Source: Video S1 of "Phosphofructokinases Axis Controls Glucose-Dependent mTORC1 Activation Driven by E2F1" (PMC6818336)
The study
The authors use human U2OS cells carrying ER-E2F1, a form of the transcription factor E2F1 that can be switched on with the drug OHT, to ask whether and how glucose and glycolytic enzymes are linked to the growth regulator mTORC1, which is activated at lysosomes.

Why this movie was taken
It is a live-cell imaging test of where a glycolytic enzyme is found relative to lysosomes. U2OS ER-E2F1 cells were transfected with two plasmids: PFKP-EGFP (green), the P isoform of the enzyme PFK1, and LAMP1 fused to a red protein (red), which marks lysosomes. The legend calls the red tag mCherry, the main text mRFP. Whether OHT was added is not stated. Single panel; a white box outlines a region at upper left in the first frame. The printed clock runs from 0 to 29 sec over 300 frames (about 0.1 s per frame if evenly spaced). The legend gives a 5 µm scale bar.

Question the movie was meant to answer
Where is the green signal relative to the red vesicles, and how does each behave over time?

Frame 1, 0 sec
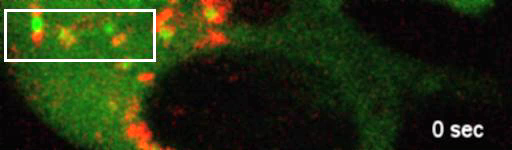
This human U2OS cell carries two reporters that let us ask whether a glycolytic enzyme associates with lysosomes. PFKP is an isoform of PFK1, which commits sugar to glycolysis by phosphorylating fructose-6-phosphate and is classically considered a cytosolic enzyme. LAMP1 sits in the membrane of lysosomes and late endosomes; from other work, this is the surface where Rag GTPases recruit mTORC1 and Rheb activates it, and motors carry these organelles along microtubules. PFKP held there could place glycolysis near mTORC1, but this movie tests only location, and whether E2F1 was switched on is not stated.

At the start, most PFKP-EGFP is spread through the cytoplasm and largely absent from a dark oval that is probably the nucleus. A small fraction is concentrated in puncta. In the boxed cytoplasm, the brightest punctum lies against LAMP1 signal, another mixes with it, and a fainter one has little LAMP1. Many LAMP1 vesicles cluster beside the nucleus, several with no obvious PFKP enrichment, so the association looks selective.

One frame cannot separate attachment from chance proximity below the resolution limit, and the puncta might be assemblies or aggregates of overexpressed enzyme. Sustained movement together would argue for a physical link.

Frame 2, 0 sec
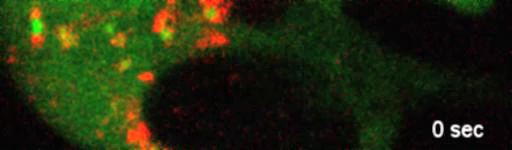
Over this first tenth of a second the PFKP puncta and their neighbouring lysosomes largely hold position, with no clear directed transport and no obvious gain or loss of enzyme at the puncta. The brightest PFKP punctum remains between two LAMP1 signals. These could be two lysosomes, or two parts of one organelle's membrane. PFKP inside an acidic lumen is less likely, because low pH strongly dims EGFP, so a punctum this bright probably faces the cytosol or sits in a non-acidic compartment.

The mixed PFKP–LAMP1 structure beside it changes outline slightly but stays together, within what small jostling and pixel noise could produce. Nearer the nucleus, LAMP1 forms a curved profile with a PFKP spot against its lower edge, which fits enzyme concentrated at one patch of a lysosome or between clustered ones.

Staying adjacent for so short a time is compatible with tethering, but two unlinked bodies in crowded cytoplasm would not have had time to separate.

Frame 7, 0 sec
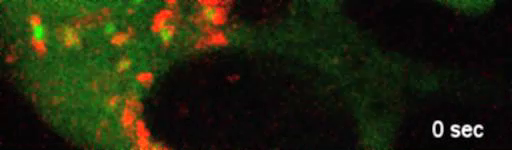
The brightest PFKP punctum and the LAMP1 signals on either side of it now shift together, a short way along their shared axis, and tilt slightly. Nearby mixed PFKP–LAMP1 structures barely move, so drift of the whole cell is a poor explanation. Keeping the same order while moving is the first modest support for a physical link, perhaps enzyme held on the cytosolic face of a lysosome or between two of them. The step is shorter than the trio itself, however, so local cytoplasmic flow carrying unlinked neighbours remains possible.

Beside the nucleus, a compact LAMP1 mass resolves into at least two bodies. One moves along the nuclear edge toward the looser group above it, while the other stays behind. This is probably clustered lysosomes separating, by motor pulling or jostling, though movement through the focal plane could contribute. These lysosomes rearrange without obvious PFKP enrichment, again suggesting that only some carry concentrated enzyme.

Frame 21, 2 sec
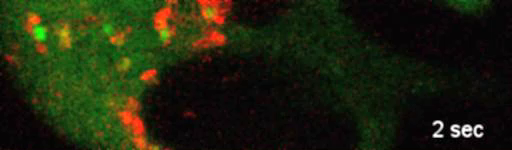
The brightest PFKP punctum keeps both LAMP1 neighbours through this interval, but the group tilts further and the LAMP1 signal on its lower side shrinks and dims in steps while the punctum stays bright. That lysosome, or lysosomal membrane, has probably slipped partly out of focus or is changing shape; two seconds is short for real loss of LAMP1. Unequal change on the two sides slightly favours two separate bodies over one rigid organelle.

Elsewhere, PFKP and LAMP1 also stay paired. A small mixed structure near the nucleus shows LAMP1 toward one end and PFKP toward the other for much of the interval, as expected if enzyme sits beside or on one patch of a lysosome. The PFKP spot under the curved LAMP1 profile also keeps its place.

The clustered lysosomes at the nuclear edge briefly open a gap and close it again, and the lone one above them makes only a small turn and shift. This looks more like confined jostling than sustained motor-driven transport, so my earlier suggestion of cluster separation was too strong.

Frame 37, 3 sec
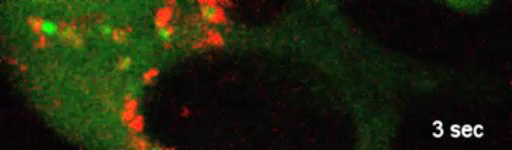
The brightest PFKP punctum now separates from one LAMP1 neighbour but stays with the other. It swings from below the upper lysosome to beside it, mostly in the first half of this interval, and touches it throughout. The lower LAMP1 body does not follow, so a gap opens; by the end it stretches back up, mainly toward the upper lysosome. This supports two separate LAMP1 bodies and weakens my earlier idea of one trio moving as a unit. Pivoting without losing contact suggests the enzyme assembly is attached to one lysosome, probably at its cytosolic face. Rotation of the lysosome itself or sliding along its surface would look similar.

The mixed PFKP–LAMP1 structure beside it briefly resembles a LAMP1 ring around PFKP signal, then spreads into a fainter patch. A loosening vesicle cluster or movement through focus could explain that. PFKP keeps its place under the curved LAMP1 profile, while the lysosomes at the nuclear edge only jostle.

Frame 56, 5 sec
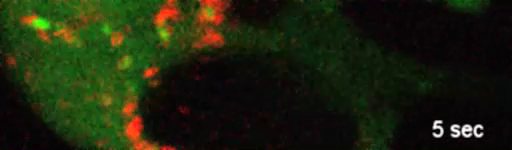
The brightest PFKP punctum and its upper LAMP1 partner now travel together toward the cell edge. For most of the interval they only jostle in contact, then in roughly the last third of a second they step outward as a pair, with the LAMP1 body leading and PFKP trailing. The lower LAMP1 body, which had drawn up against them, is left behind. This is the strongest evidence so far that the enzyme assembly is physically coupled to one particular lysosome. A brief motor pull could cause such a step, but it is still short and a local cytoplasmic push remains possible. The punctum looks stretched along its path, perhaps from moving during the scan.

The fainter PFKP–LAMP1 structures stay mixed, including the one nearest the nuclear edge. Farther down, a weak mixed spot flickers and then sharpens, more likely entering focus than newly assembling.

The PFKP-poor lysosomes beside the nucleus pack together, then part, and the gap persists here, so small separations do occur.

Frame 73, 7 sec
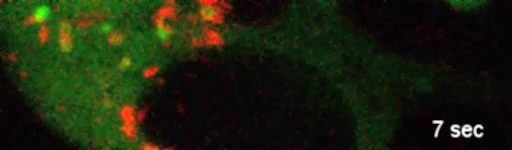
The brightest PFKP punctum and its LAMP1 partner stay in contact while changing both direction and orientation. The pair continues toward the cell edge until about 6 sec, then drifts partway back as PFKP pivots from beside the lysosome to above it. My earlier outward "travel" was therefore a brief excursion rather than sustained transport. Staying paired through a reversal and a turn strengthens the case for tethering, since unlinked neighbours would be expected to part. The lower LAMP1 body is the contrast: it touches the punctum early, then separates and swings independently, showing that contact alone does not hold.

The neighbouring mixed structure fades, then turns from oblique to upright as one elongated body, with LAMP1 strongest centrally and PFKP extending toward both ends. Enzyme on the lysosome's surface would fit, as would closely packed vesicles.

At the nuclear edge, the PFKP-poor lysosomes close their gap again, consistent with confined jostling. A dimmer LAMP1 body beside them probably entered focus.

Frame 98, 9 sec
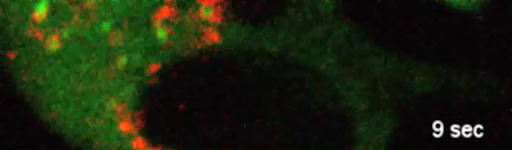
The PFKP-poor lysosomes at the nuclear edge now rearrange more than before. Within the first second, the brightest LAMP1 mass slides along the nucleus and leaves a dimmer part behind, with a thin LAMP1 bridge between them; by 9 sec, bright signal lies closer to that part again. A membrane briefly stretched by a motor would look like this, but so would overlapping lysosomes sliding apart. Beside them, a weak spot of mixed PFKP and LAMP1 sharpens, then fades as it meets the trailing part. Both markers change together, which suggests one structure crossing the focal plane more than fresh PFKP recruitment.

The brightest PFKP punctum keeps its LAMP1 partner, which swings from its outer side to below it. This extends the evidence for a flexible tether. The neighbouring elongated mixed structure moves toward the cell edge, mostly in the second half, and becomes compact without losing either marker. It ends near the wandering lower LAMP1 body, so its PFKP also appears to travel with lysosomal membrane.

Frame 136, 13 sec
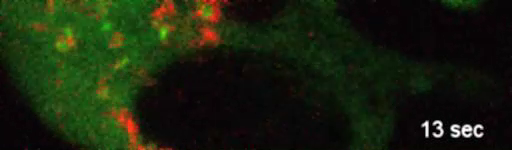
The brightest PFKP punctum and its LAMP1 partner shift together toward the upper limit of the imaged field and are gone by about 11 sec. They most likely moved out of view, so this pair can no longer test tethering and its disappearance does not show disassembly.

Another association now stands out beside the nucleus. A weak mixed PFKP–LAMP1 spot draws away from the PFKP-poor lysosome cluster; a LAMP1 body approaches from the cytoplasm and lies on its far side by about 12 sec, and the two stay adjacent to 13 sec. The spot has probably met or been joined by a lysosome. The mixed structure in the upper cytoplasm drifts back toward the nucleus, keeping both markers while its shape changes.

PFKP under the curved LAMP1 profile stays in place, but the LAMP1 arm that reaches down to it thins faster than the rest of the profile. General LAMP1 fading does not explain such a local loss, so the arm is probably withdrawing, narrowing or tilting out of focus.

The PFKP-poor cluster lines up along the nuclear edge, probably by rearranging among its members. The lone lysosome above it holds until late, then abruptly becomes a faint smear, too fast for LAMP1 turnover and more consistent with leaving focus.

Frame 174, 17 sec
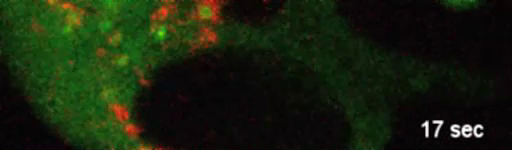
The curved LAMP1 profile now loses its connection with the PFKP spot beneath it. Its thinning lower arm shortens, and a small mixed PFKP–LAMP1 piece from that arm swings to the PFKP spot's outer side, so by about 17 sec a gap lies between spot and profile. PFKP stays in place and keeps only a weak LAMP1 patch on its nuclear side. The contact was therefore not permanent, or was made by a smaller neighbouring vesicle.

A mixed PFKP–LAMP1 structure in the upper cytoplasm moves as a unit. It first shifts about its own width toward the nucleus, while a PFKP-rich knob draws out near 14 sec and rejoins by about 15 sec. It becomes compact, then by 16 sec stretches obliquely and moves toward the upper limit of the field, reaching more LAMP1 signal by 17 sec. Both markers shift together, a second case for physical coupling. A brief motor pull is possible, though the path is short.

Beside the nucleus, the LAMP1 body that had met the weak mixed spot is gone by 14 sec, so that meeting was transient; the spot dims by 16 sec, probably leaving focus. The lone lysosome reappears dimmer at about 14 sec, supporting a focus change. The PFKP-poor cluster contracts, then opens into two bodies by 17 sec. Another PFKP spot remains encircled by LAMP1, perhaps between clustered lysosomes.

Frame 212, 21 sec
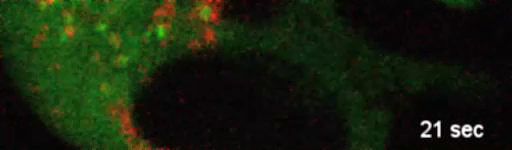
The mixed PFKP–LAMP1 structure in the upper cytoplasm reverses its recent shift toward the field's upper limit. By about 18 sec it is already an oblique, elongated chain running in from LAMP1 at the field limit, and its inner end then slides gradually back into the cell. By 21 sec it resolves into a compact spot, with LAMP1 and PFKP still touching, apart from signal at the limit. Clustered vesicles separating would explain this, as would a stretched lysosome dividing or tilting through focus. Either way, enzyme stays with lysosomal membrane through the change of shape.

Association is not universal, however: a neighbouring PFKP punctum persists with little LAMP1. The PFKP spot that had touched the curved LAMP1 profile also stays apart from it now, with only a weak LAMP1 patch at its side, while the small mixed piece from the lost arm moves off a short way toward the cell edge. The LAMP1-encircled PFKP holds its place.

At the nuclear edge, the two PFKP-poor lysosomes become one dimmer, continuous band, the upper one loosening first. Overlap and partial defocus are likelier than fusion. The weak mixed spot beside them fades, then reappears compact with both markers, again as expected for one structure crossing focus.

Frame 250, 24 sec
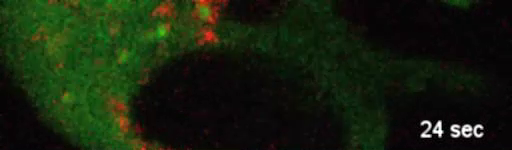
The weak mixed PFKP–LAMP1 spot beside the nucleus now makes the clearest directed run so far. It creeps away from the nuclear edge until about 23 sec, then speeds up toward the cell edge, covering three to four times its own width overall while PFKP beside the nucleus stays put. That pattern fits a lysosome pulled outward along a microtubule, probably by kinesin, though no motor or track is labelled. Both markers remain with the spot throughout. LAMP1 tends to lie on one flank of PFKP, but by much less than the spot's width, so it may mark a patch of the same organelle and does not show rolling. Travel this far together is stronger evidence for coupling than earlier short steps.

The mixed structure in the upper cytoplasm drifts toward the cell edge and blurs into a faint patch, probably leaving focus. By 24 sec it lies beside a LAMP1 body with little PFKP, probably the one that wandered nearby earlier, with little or no gap between them. The nearby PFKP punctum with little LAMP1 disappears, also probably by defocus.

The PFKP-poor band at the nuclear edge resolves into two bodies again, which supports overlap over fusion.

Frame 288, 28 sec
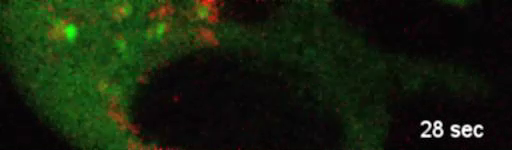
The mixed PFKP–LAMP1 spot that ran toward the cell edge now turns at about 25 sec and comes all the way back to where its run began near the nucleus. It returns in two quick steps, at about 26 and 28 sec, with a pause between, and both markers stay together. Reversal is typical of lysosomes switching between kinesin and dynein, though neither motor is labelled. Enzyme that follows the organelle out and back is hard to explain by chance proximity.

In the upper cytoplasm, a separate PFKP-poor LAMP1 body moves in and meets the blurred mixed structure at about 25 sec. LAMP1 first caps the PFKP; by 27 sec the structure resolves into a LAMP1-rich body and a mixed body that stay touching. Lysosomes meeting would explain this; some sharpening may come from refocusing.

A very bright PFKP punctum enters from the field limit at about 28 sec and quickly settles against that mixed body. It may be the one lost near 11 sec, but it arrives without a distinct LAMP1 partner: either it has left its former lysosome or it is another punctum. This new contact is too brief to show tethering.

The PFKP spot near the curved LAMP1 profile stays separated from it, and the LAMP1-encircled PFKP remains in place.

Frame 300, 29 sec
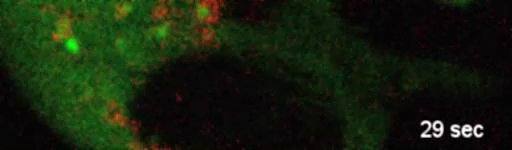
The brightest PFKP punctum keeps its new contact with the mixed PFKP–LAMP1 structure as the two turn around each other. PFKP moves from beside that structure to below it, first quickly and then in smaller steps, without a gap opening. About a second of contact through a turn makes docking more plausible, but a bright punctum touched and left another LAMP1 body earlier, so a lasting tether is not shown.

The mixed spot that had returned to the nucleus creeps outward again. Its LAMP1 weakens while PFKP remains faintly visible, probably as it tilts or starts to leave focus. The PFKP spot near the curved LAMP1 profile stays separated from it, the LAMP1-encircled PFKP holds its place, and the lysosomes at the nuclear edge remain PFKP-poor.

Over 29 seconds, most PFKP stays diffuse. Some puncta stay with particular lysosomes through turns and reversals, while other contacts loosen within seconds. That supports selective, reversible physical coupling, but the movie cannot show what holds the enzyme there, its activity, or any effect on mTORC1.

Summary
PFKP, a glycolytic enzyme, is mostly diffuse in the cytoplasm of this U2OS cell, but a minor fraction forms puncta, several beside or overlapping LAMP1-marked lysosomes. From other work, the lysosomal surface is where mTORC1 is activated. From 0 to 2 sec the brightest punctum sat between two LAMP1 bodies. By 3 sec it had parted from one and pivoted around the other, and it stayed with that partner through a short outward excursion and return (5–7 sec). The pair left the field by about 11 sec. Between about 10 and 17 sec, a curved LAMP1 profile lost its contact with the PFKP spot beneath it. Another mixed spot crept from the nuclear edge, ran toward the cell edge by 24–25 sec and was back where it began by 28 sec, with both markers together, probably by switching motors. A bright punctum, perhaps the lost one, entered near 28 sec without an obvious LAMP1 partner and stayed against a mixed PFKP–LAMP1 structure to 29 sec. Perinuclear lysosomes with little PFKP mostly jostled in place while drifting slowly outward with the nucleus. LAMP1 fades steadily from the start, to well under half, while diffuse PFKP holds after an early dip; this is probably bleaching, with some focus change, and is not evidence of lysosome loss.

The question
The movie answers this partly. Most PFKP is cytosolic, while several puncta touch or overlap LAMP1 vesicles (0, 2 and 9 sec) and some move with them. The pivot and reversal at 3–7 sec and the out-and-back run at 24–28 sec support physical coupling best; the frame at 29 sec shows a new contact. Association is selective and can be brief: lysosomes at the nuclear edge stay PFKP-poor, one PFKP punctum had little LAMP1 at 21 sec, one LAMP1 body touched the bright punctum and left, and the curved LAMP1 profile parted from its PFKP spot by 17 sec. One overexpressing cell in one optical plane, without a control protein, cannot establish direct binding, frequency, or any dependence on E2F1 or effect on mTORC1.

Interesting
First, PFKP is enriched at some lysosomes but not at the cluster by the nucleus. Lysosomes may differ in maturity or surface proteins. I am fairly sure of the difference in this plane, not its cause. Endogenously tagged PFKP, imaged in 3D with Rab7, mTOR and pH markers, would test it.

Second, the brightest punctum pivots around one lysosome and releases another, like a compact assembly docked at a surface. It could be a condensate, enzyme on a small unlabelled vesicle, or an overexpression aggregate. Filaments of PFKP alone are less likely, because the liver isoform PFKL forms them in vitro but PFKP is reported not to [PMC12670391]. I am moderately sure of docking and unsure of its nature. FRAP, correlative electron microscopy, and near-endogenous PFKP compared with PFKL would separate these.

Third, one PFKP spot stays encircled by LAMP1 from 0 to 29 sec. Enzyme could be trapped between clustered vesicles or enclosed in a poorly acidic compartment, perhaps for degradation. The persistence is fairly certain, enclosure uncertain. Super-resolution imaging, an acid-resistant tag and bafilomycin would help.

